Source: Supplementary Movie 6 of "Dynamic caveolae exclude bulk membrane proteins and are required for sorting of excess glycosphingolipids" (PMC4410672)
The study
The authors use genome editing to tag two caveolar coat proteins at their own genes in mouse NIH3T3 fibroblasts, so that they are made at endogenous levels, and study the dynamics, membrane composition and function of caveolae.

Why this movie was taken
It is one of a set of live recordings of the doubly edited cells given a fluorescent endocytic cargo. Here the cargo is transferrin-alexa647, present continuously from 15 min before imaging; internalized transferrin is used as a marker of classical early endosomes. Imaging is by TIR (total internal reflection) illumination, which shows structures at or near the cell surface next to the coverslip. Four panels show the same region: top left caveolin-1-GFP, top right cavin-1-mCherry, bottom left transferrin (all greyscale), bottom right the merge (green, red and blue, respectively). Red arrows are added by the authors to point out structures. Acquired at 1 frame per second, played at 15x real time. No clock or scale bar is visible in the frames supplied.

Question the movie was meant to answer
How do structures carrying the two caveolar proteins behave over time, and how does their distribution relate to that of transferrin?

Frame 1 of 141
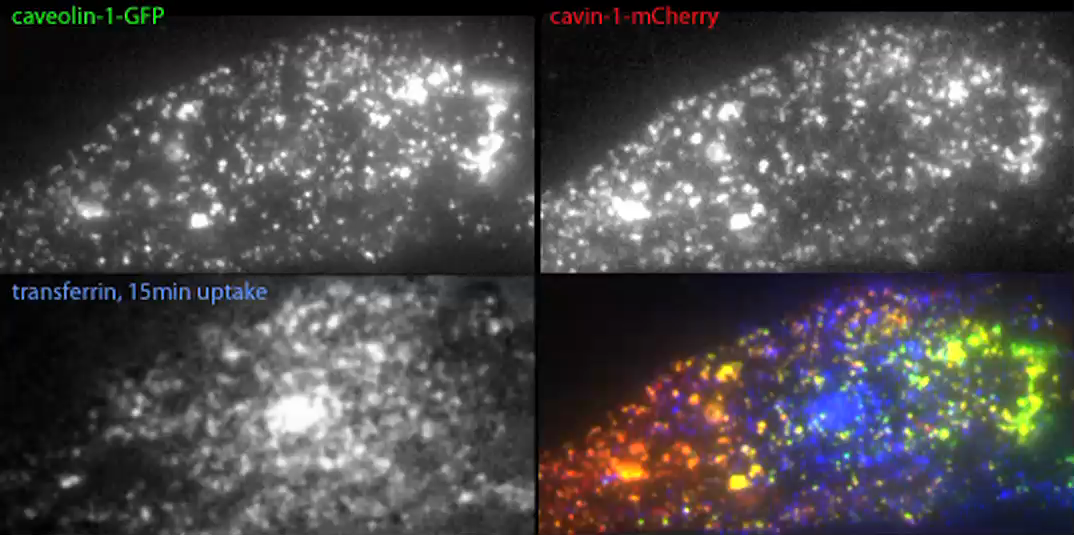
This fibroblast has packed the membrane facing the coverslip with caveolae, flask-shaped pits roughly 60-80 nm across. Caveolin-1 is embedded in the membrane of each pit, and cavin-1 is recruited from the cytosol to complete the coat. Both are made here at endogenous levels, so the coats should not be distorted by overexpression. Caveolin-1 and cavin-1 mark many of the same diffraction-limited puncta, as expected of assembled coats, while larger bright patches near the cell margin are probably clustered caveolae. The balance between the two proteins appears to shift from one end of the cell to the other, more likely from uneven evanescent illumination than from different coat composition.

Transferrin reports a separate route: its receptor enters mainly through clathrin-coated pits, passes through early endosomes and recycles. After 15 minutes of uptake, transferrin fills many scattered puncta and a dense central mass, probably recycling endosomes gathered near the nucleus. The caveolar proteins show no matching central concentration, so the two systems are distributed differently overall, though some puncta lie close together.

The recording will test whether caveolar structures stay put or move as carriers with both coat proteins, and whether any meet transferrin-loaded endosomes. A single frame cannot distinguish surface pits from detached vesicles just beneath the membrane.

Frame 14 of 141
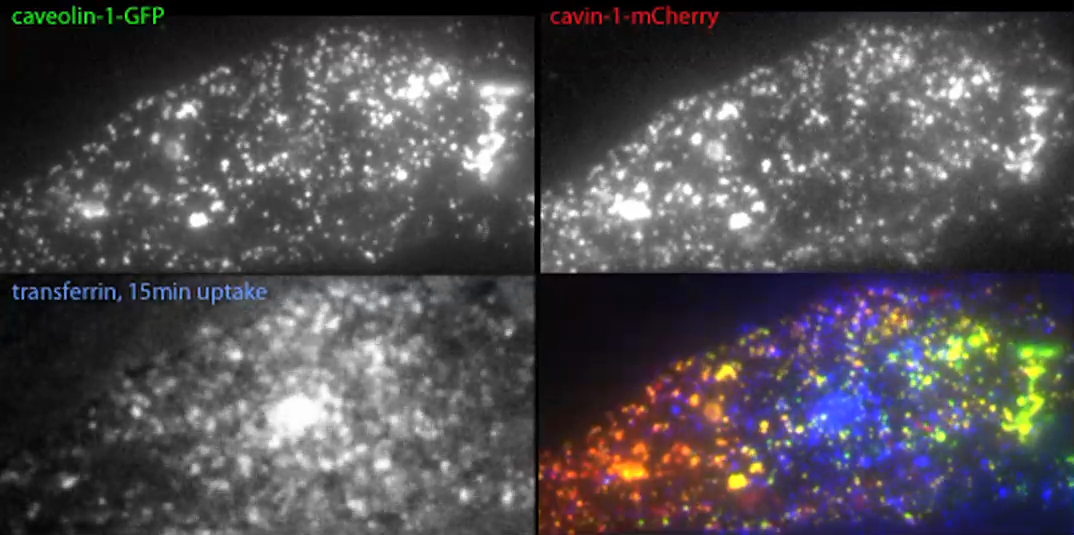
Over these 13 seconds the two membrane systems behave very differently. Most caveolae hold their positions: about 85% of caveolin-1 puncta can be followed throughout and typically shift by only a fraction of their own width, with cavin-1 unchanged in step, so these coats show no widespread disassembly or departure from the surface. In other work on this cell line, the neck proteins EHD1, EHD2 and EHD4 share the job of restraining and clustering caveolae, and losing EHD2 alone barely changed mobility (PMC5640515); similar restraint probably operates here. Immobility fits surface pits but doesn't prove that every punctum is still open to the outside. A few small carriers could also be lost among so many puncta.

The transferrin compartments, in contrast, rearrange within seconds: only about half of their puncta can be followed for 10 seconds. They shift, brighten or fade around a central mass that stays put, as expected if small endosomes travel along microtubules and move in and out of the evanescent field while the recycling compartment remains anchored. With transferrin this dense and mobile, brief overlap with a stationary caveola could be chance; cargo delivery would need sustained, joint movement, which is not evident here.

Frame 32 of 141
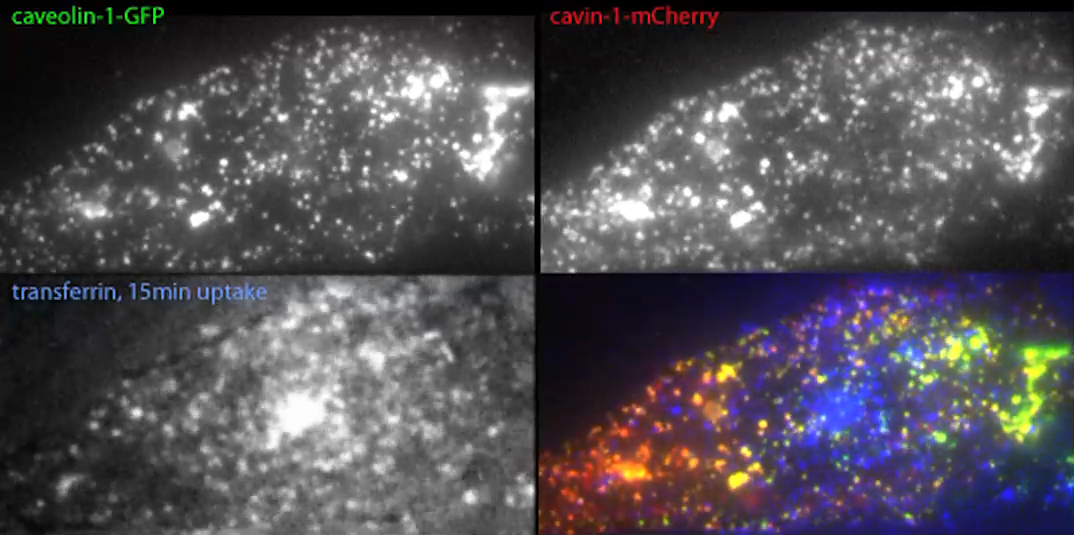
The transferrin pathway is now forming tubules as well as moving small vesicles. Over about 9 seconds, a transferrin-filled compartment between the central mass and the cell margin draws out into a thin, bent tubule, which by the end looks shorter or broken into segments. Microtubule motors pulling on an early or recycling endosome probably produce such tubules, which in other cells carry receptors back to the surface. A tubule sliding into the evanescent field, or neighbouring endosomes lining up, could look similar.

Neither caveolin-1 nor cavin-1 outlines this tubule. The caveolar clusters beside it stay compact and in place, so proximity brings no visible joint movement or merging here.

Most caveolae remain fixed, but the large assembly at the margin gradually changes from separate patches to a more continuous shape in both proteins. The coats therefore seem to shift together, perhaps because the underlying membrane folds or moves, rather than cavin-1 leaving caveolin-1.

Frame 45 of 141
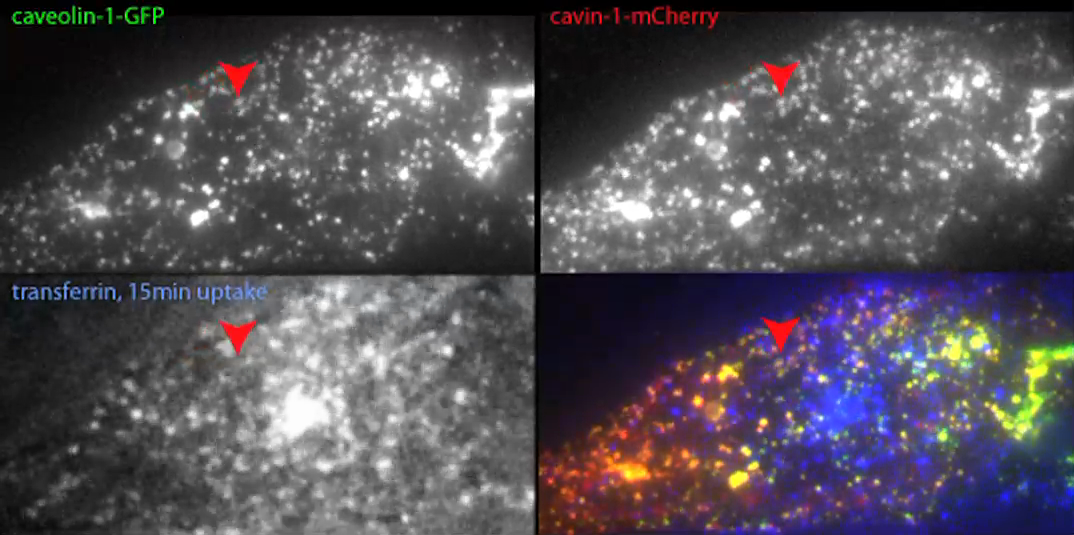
A small caveolar carrier probably leaves a cluster near the cell margin here. The authors' arrow follows a caveolin-1 punctum that is beside the cluster at first, jumps clear of it within about 3 seconds, then creeps onward over the next 6. Once clear, the punctum stands alone and contains cavin-1 as well, so the coat travels intact. Such a burst and slowdown would suit a detached vesicle pulled along a microtubule or actin and then held up. A caveola gliding laterally within the plasma membrane could look similar, and budding itself is not resolved.

A second, unmarked carrier leaves from the other side of the cell in the same seconds. A bright punctum with both proteins, steady until then, darts several of its own widths away within about 2 seconds and is lost, probably by leaving the evanescent field or blending into its neighbours. Cavin-1 is a little further along than caveolin-1 during the jump, as expected if the two were imaged in sequence. The transferrin spot beside it stays behind, and no transferrin spot clearly makes the arrowed carrier's journey either, so nothing yet ties either carrier to an early endosome.

The transferrin tubule shortens to a rod and rounds up into a compact spot, and a longer, differently oriented one becomes visible nearby, showing how fast that compartment remodels while most caveolae stay fixed.

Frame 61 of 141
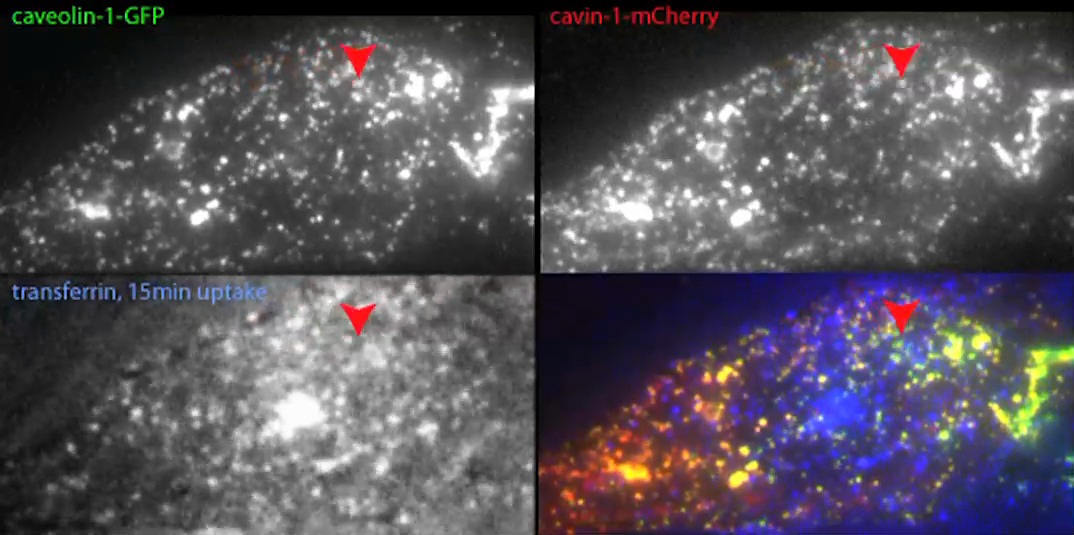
The carrier now makes a long, directed run, which strengthens the case for a detached caveolar vesicle hauled by motors. It creeps for about 5 seconds, speeds up over the next 5, almost stalls and then advances again, crossing nearly a quarter of the visible region in 16 seconds while keeping roughly parallel to the cell margin. Such persistence, past fixed caveolae, weakens the lateral-gliding explanation. The pauses could reflect motor detachment or snagging on cortical actin.

Caveolin-1 and cavin-1 sit together at most of the marked positions, so the coat probably stays assembled in transit. During the fastest stretch, for about 2 seconds, neither protein is distinct where the arrow points. The carrier may be blurred by its speed or dip briefly out of the evanescent field, and its identity across that gap rests on the arrow.

Transferrin along the carrier's path is no higher than beside it, so no endosome keeps pace. Transferrin endosomes remodel independently, with a curved tubule appearing on the other side of the central mass and straightening into a short rod.

Another caveolar punctum, with both proteins, appears from one second to the next near the cell margin and then holds still for at least 8 seconds. It has probably travelled in quickly or risen into the evanescent field, so the marked carrier is not the only mobile one.

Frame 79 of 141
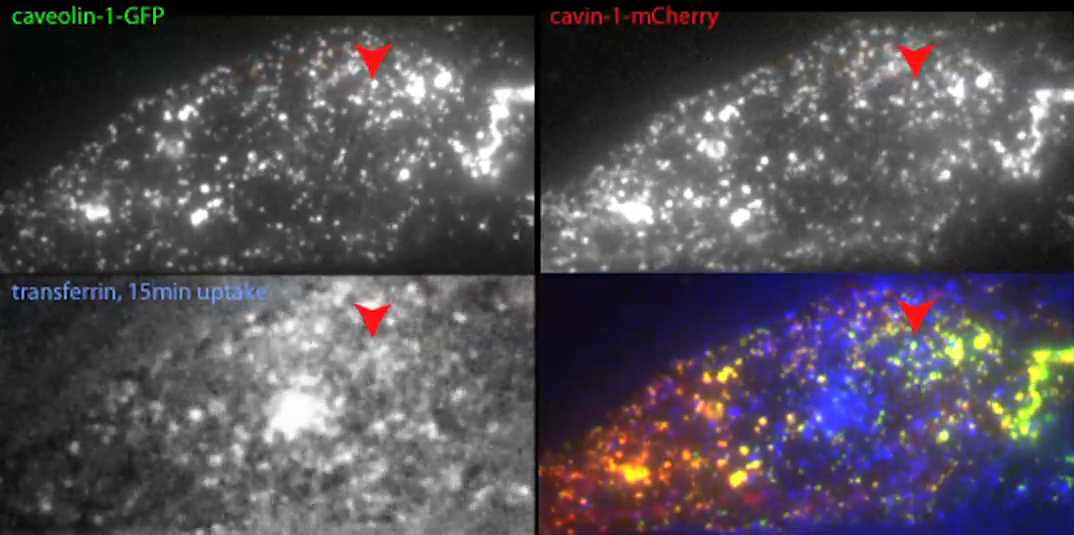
The caveolar carrier has stopped. It covers most of its remaining distance in the first 3 seconds, creeps for a few more, then only jitters for about the last 9 to 12 seconds beside the dense caveolar area. It may have lost its motor, snagged on cortical actin, or docked at the plasma membrane. It now stands clear of its neighbours, and caveolin-1 and cavin-1 coincide in it, so the coat has survived the journey. In other work, caveolae undergo short-range cycles of fission and fusion with the surface (PMC7239661), so a lasting coated punctum would not reveal whether its neck has reopened. A stationary caveola and a parked vesicle now look alike, so some of the "fixed" majority could also be paused carriers.

The carrier has come to rest where a transferrin-rich compartment already lay; transferrin occupied this site through most of the preceding minute. The end of that compartment overlaps the carrier for roughly the first 10 seconds, then shifts and fades beneath it while the carrier stays put. The carrier did not bring this transferrin with it, and the brief overlap shows no stable capture. Across the cell, the transferrin rod breaks into separate spots and is lost within about 9 seconds.

The large marginal assembly reshapes in both coat proteins: its side arm, a strand at the start, shortens and breaks into more rounded patches, suggesting that membrane and coats move together.

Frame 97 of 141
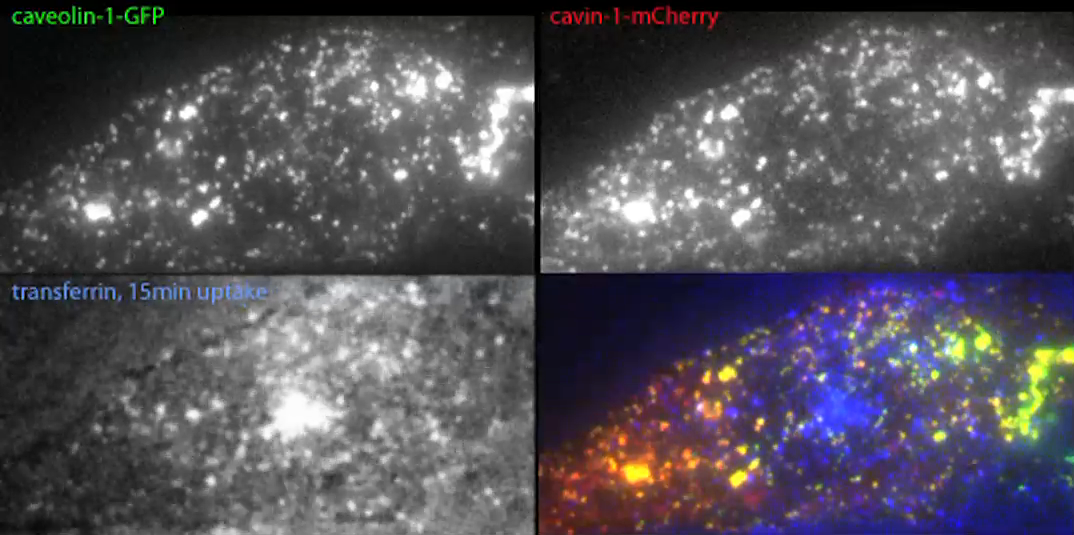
The caveolar carrier stays parked with its coat intact. The arrow is gone within about 3 seconds, but the punctum is well separated from its neighbours and can be followed without it. Caveolin-1 and cavin-1 coincide throughout these 18 seconds, and cavin-1 is at least as strong as when the carrier arrived. It settles by about 9 seconds and then barely moves.

Transferrin returns to the carrier's position by about 6 seconds and stays there for the remaining 12 or so. The carrier may be docked on an early endosome, or even fused with it while keeping its coat. Yet transferrin lay at this site long before the carrier came, so a caveola or parked vesicle above an endosome anchored there explains the overlap equally well. TIR cannot resolve their separation in depth, and the two are not seen travelling together.

Elsewhere, most caveolae and clusters keep their places, and the central transferrin mass stays anchored. No new transferrin tubule is clear, though compression blurs the finer endosomes.

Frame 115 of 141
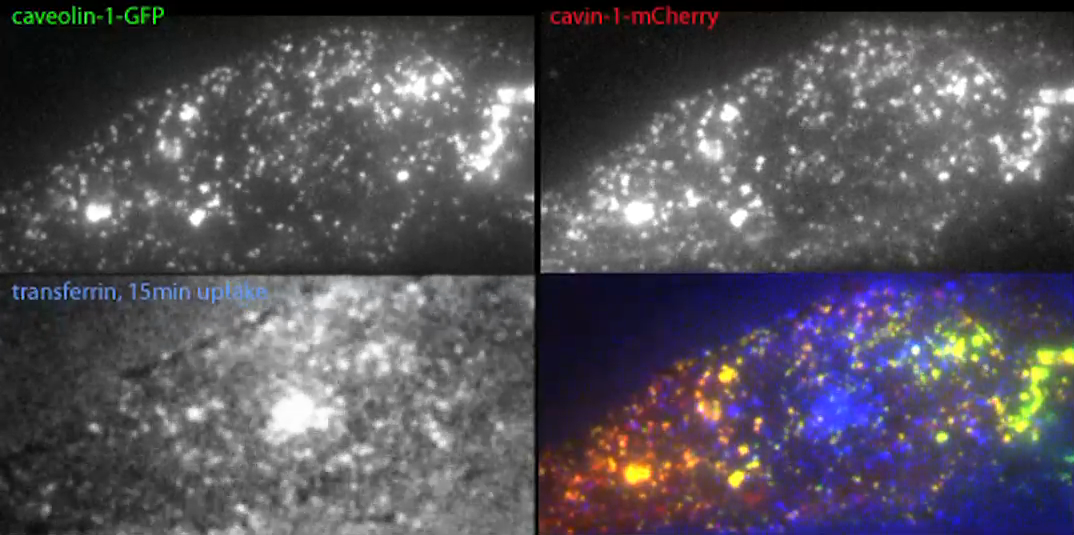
The parked carrier still coincides with transferrin, extending that overlap to roughly 30 seconds. Cavin-1 remains in the carrier as clearly as caveolin-1, so nothing suggests that contact with an endosome has stripped the coat. Such persistence makes a passing endosome less likely and fits docking on a relatively stationary early endosome. The pair never visibly travels together, however, so a surface caveola above an anchored transferrin compartment remains possible.

Another small caveolar structure becomes visible during this interval. Between two large clusters of the dense area, a faint spot strengthens in both proteins over about 4 seconds, becoming distinct in caveolin-1 a second or two before cavin-1, and then stays nearby as a compact punctum. A coated vesicle probably moves in from a neighbouring cluster or from deeper in the cell; local assembly of a new coat is a less likely alternative. Transferrin does not collect there. The rounded cluster beside it shrinks somewhat, mainly in caveolin-1, so it could be the source, though no separation is resolved.

The central transferrin compartment stays anchored while its outline changes, as if endosomes join, leave or shift around it. A short transferrin rod nearby lasts at least 12 seconds without matching caveolar signal, so not every elongated endosome breaks up quickly.

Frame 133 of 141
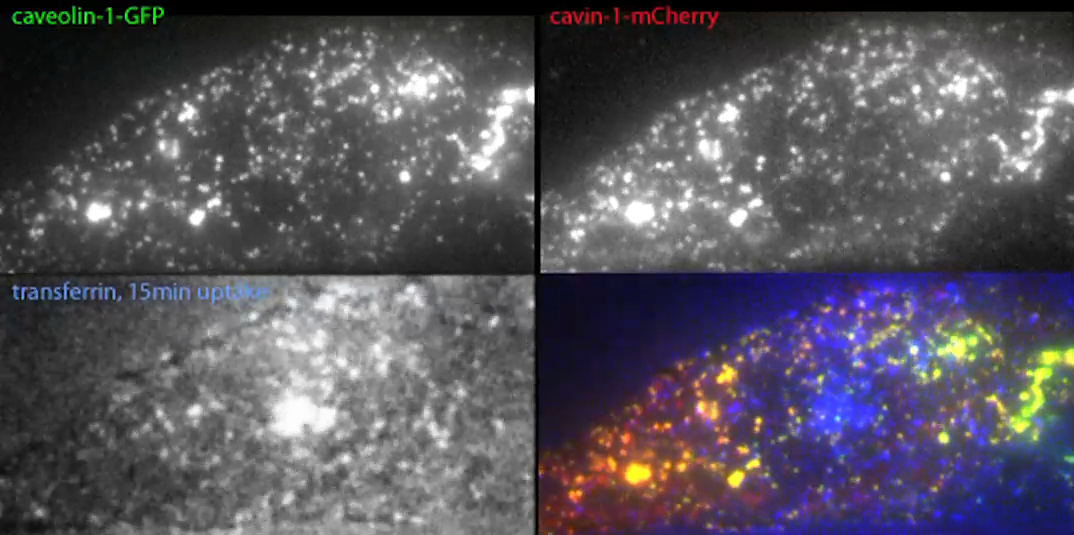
The large caveolar assembly at the margin is reshaping again, and both coat proteins change with it: its side arm, a set of patches at the start, becomes a thinner, nearly continuous strand within about 6 seconds and then persists. Earlier this arm broke into rounded patches, so the change looks reversible. The underlying membrane is probably folding or being pulled by cortical actin while its caveolae stay assembled, although neighbouring caveolae simply crowding into a line would look similar.

Where the carrier parked, caveolin-1 and cavin-1 both coincide with transferrin, extending the overlap to nearly 50 seconds with the coat intact. Such stability favours a docked carrier over a passing endosome, yet without joint movement a caveola above an anchored compartment remains possible.

The transferrin rod noted earlier lasts another 15 seconds or so, then bends and becomes less continuous, still without matching caveolar signal.

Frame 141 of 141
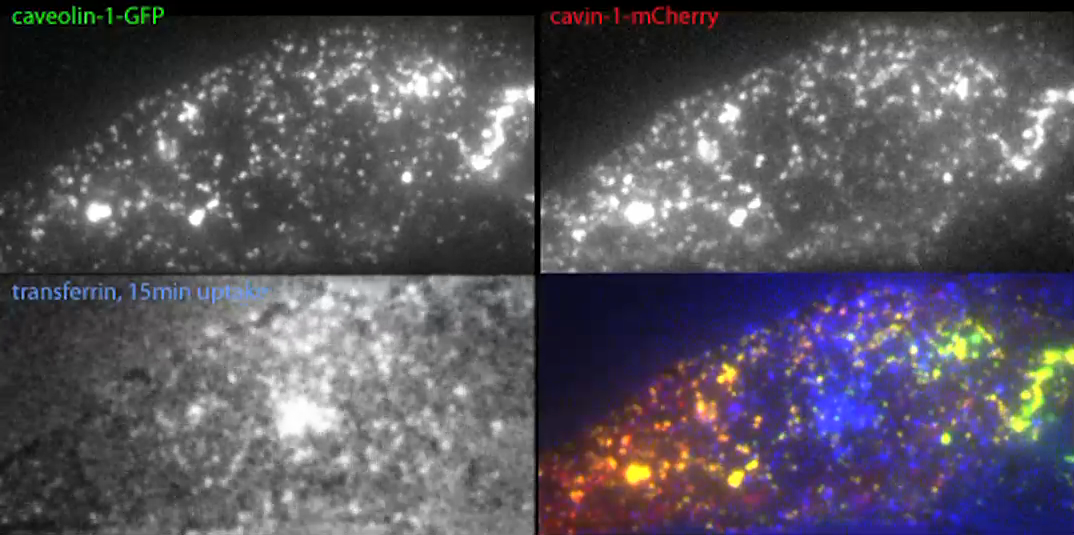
Most caveolae hold still to the end: over these 8 seconds about four fifths of the puncta can be followed, shifting by only a fraction of their width, and the marginal assembly keeps its strand-like arm in both proteins. Over the whole recording the small puncta are less fixed. The large clusters are still recognisable, but only about a third of the starting puncta can be followed from first frame to last, and those have typically crept by about their own width. Some of the rest are lost to crowding, but the surface pool probably also rearranges slowly and exchanges a few carriers.

The parked carrier still contains both caveolin-1 and cavin-1 and still coincides with transferrin, extending the overlap to nearly a minute. Cavin-1 does not decline, so the coat shows no sign of coming apart. Docking or a surface caveola above an endosome fits this best; fusion with the coat retained cannot be excluded.

Transferrin compartments stay restless: beside the anchored central mass, a thin, elongated endosome shows for a few seconds and is then lost, probably by fragmenting or leaving the evanescent field. No caveolar signal outlines it, so transferrin traffic continues largely apart from the caveolar pool.

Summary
This fibroblast keeps two largely separate membrane systems near its coverslip-facing surface. Caveolae, built from membrane-embedded caveolin-1 and recruited cavin-1, form a stable but not frozen pool. About 78% of caveolin-1 puncta can still be followed after 20 s, against about 25% of transferrin puncta. Over the full 140 s the large clusters persist, while only about a third of small puncta can be followed, typically creeping by their own width. The large marginal assembly changes from patches to a strand, breaks up by about 78 s and re-forms by about 120 s, with both proteins moving together.

One small marked carrier probably leaves a marginal cluster at about 35 s. It runs along the cell in bursts until about 62 s, apparently hauled by motors, and then parks. It keeps both coat proteins to the end. From roughly 84 s it steadily overlaps transferrin, but transferrin was already at that site before it came. Other puncta carrying both proteins dart away (about 35 s) or appear (about 52 s and 98–102 s) without an arrow.

Transferrin, delivered mainly through clathrin-coated pits, fills restless endosomes around an anchored, probably recycling compartment. These form tubules or rods that shift, round up, break or vanish, without matching caveolar signal.

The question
The movie answers this largely. Caveolin-1 and cavin-1 share most puncta and have closely matching distributions throughout (correlation about 0.87). Most structures stay near their places for tens of seconds (compare frames 1, 32 and 45), while a few move or appear suddenly with both proteins (frames 35–37, 36–64, 53 and 99–103). Coats therefore stay assembled during transport.

Caveolar structures are distributed independently of transferrin (correlation about 0.02), and the central transferrin mass has no caveolar counterpart. The parked carrier's overlap (about frames 85–141) fits docking on an endosome. However, persistent transferrin contact is no commoner at stationary puncta (about 4%) than at positions displaced from them (about 3%). Because the two never travel together and TIR cannot resolve their depths, a surface caveola above an endosome explains it equally well. The moving events seen are too few and too incompletely detected to give a frequency.

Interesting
1. A caveolar cluster toward the tapered end of the cell stays elongated until about frame 79 and is compact by frame 97, while its caveolin-1 signal rises modestly. Caveolae may be gathering as the membrane folds. I am fairly sure of the compaction but not of any change in protein ratio, since cavin-1 is saturated. Unsaturated ratio imaging followed by correlative electron microscopy would test it.

2. A rounded structure between that end and the margin, several puncta across, shows a ring in both proteins by about frames 50–63. A bright caveolar cluster beside it divides in two at about frames 52–61, and one part comes to lie against the rim. Caveolae may line a larger invagination or vacuole, though a chance circle of puncta is possible; my confidence is moderate that the ring is real and low on what it is. Super-resolution imaging in depth, with a membrane-impermeant dye, would show its shape and whether it opens outside.

3. The carrier stops at a site that transferrin occupied through most of the preceding minute. Caveolar carriers may dock at pre-existing, anchored endosomes, or simply stall where transferrin is dense; my confidence in docking is low. Many tracked carriers, an endosome marker such as EEA1 or Rab5, and depth-resolved imaging would test this.

